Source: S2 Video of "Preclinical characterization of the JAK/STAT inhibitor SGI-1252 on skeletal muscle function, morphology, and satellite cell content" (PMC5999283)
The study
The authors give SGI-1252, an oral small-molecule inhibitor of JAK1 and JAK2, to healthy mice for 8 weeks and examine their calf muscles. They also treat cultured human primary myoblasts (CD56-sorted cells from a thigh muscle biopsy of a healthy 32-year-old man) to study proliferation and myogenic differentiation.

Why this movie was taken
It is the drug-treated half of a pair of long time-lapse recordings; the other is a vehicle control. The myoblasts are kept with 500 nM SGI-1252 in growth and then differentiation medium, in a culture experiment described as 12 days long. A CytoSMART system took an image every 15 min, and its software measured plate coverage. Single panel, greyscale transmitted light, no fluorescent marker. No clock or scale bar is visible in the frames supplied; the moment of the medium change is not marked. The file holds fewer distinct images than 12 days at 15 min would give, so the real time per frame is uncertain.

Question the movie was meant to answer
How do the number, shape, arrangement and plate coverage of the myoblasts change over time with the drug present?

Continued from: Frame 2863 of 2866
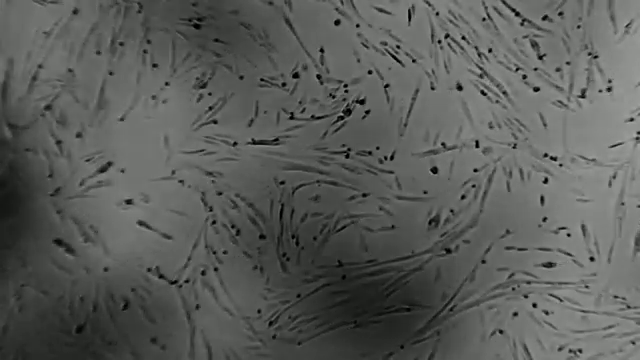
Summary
Human myoblasts attach, crawl and divide while mitogens are present, then can leave the cycle, align and fuse; JAK/STAT signalling influences both stages. With SGI-1252, 40–50 rounded cells (frame 1) spread into crawling spindles (by 127–247). Rounding followed by paired daughters showed division by about 270–367, and bodies in view reached about 200 by 715–727. After a field change at about 731, a new area filled from about 170 to roughly 600 bodies by 1441. Transient chains gave way to parallel, shifting domains, probably through collisions and reversible adhesion. At about 1446 another area appeared, and within about 25 frames many of its cells shrank in place into compact bodies, beside a sheet that survived. Survivors partly reoccupied the edge and gathered remains into clumps and a hook-shaped row, then nearly stalled by 2011. From about 2156, a further area showed aligned spindles with fewer convincing mitoses. Long, smooth strands, probably including young myotubes, increased by 2701–2863, while some retracted or broke, bodies in view fell from about 640 to 450, and dark, mostly stationary cells accumulated.

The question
The movie answers it partly. With SGI-1252 present, myoblast number and coverage clearly rise (frames 1–727, 731–1441), cells change from round to spindle-shaped (1–247), and scattered cells become chains, then locally aligned domains (715–1441). Late cells are longer and often bundled, with gaps and dark bodies between them (2701–2863), so coverage levels off. Field changes at about 731, 1446 and 2156 prevent one continuous count; they cut the file into near quarters, and the vehicle movie also changes near 1446 and 2151, so they are probably medium changes. In the vehicle movie early growth is not faster (about 260 to 430 bodies from 961 to 1431, against about 310 to 585 with drug), so no block or obvious slowing of proliferation is seen. Late in the recording the vehicle field is fuller (about 740 against 450 bodies, with higher estimated coverage), and it also forms long parallel cells and accumulates dark round bodies, so elongation and late rounding are not specific to the drug. The late difference could reflect the drug, the injured patch or the area imaged: there is one field at a time per condition, and the early vehicle images are out of focus. Fusion is likely but unproven without visible nuclei.

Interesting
1. Myoblasts over half the field shrink together just after the plate is probably handled (1446–1471), and no such zone appears in the vehicle field at the matching time. Local drying is the likeliest cause; heightened sensitivity with drug is possible. The collapse is clear, its cause uncertain. Survivors then sweep loose bodies into rows and clumps but nearly stall (1603–2011). Viability dyes and controlled wounding or brief drying, with and without drug, would test this.

2. Aligned domains bend, form rings and reopen while cells still divide (1195–1441). Crowding may therefore organise myoblasts before differentiation. I am fairly confident of the order, less so of its role in fusion. Varying density or micropatterning the plate, then measuring myogenin and fusion, would test it.

3. Long strands tighten, bead or shorten late (2491–2851). Contractile tension may exceed adhesion, destroying young myotubes or cell chains. Failure is visible; strand identity and force are uncertain. Membrane and nuclear labels, low-dose blebbistatin and a stronger matrix coating, in drug and vehicle cultures, would separate tension, adhesion and toxicity.

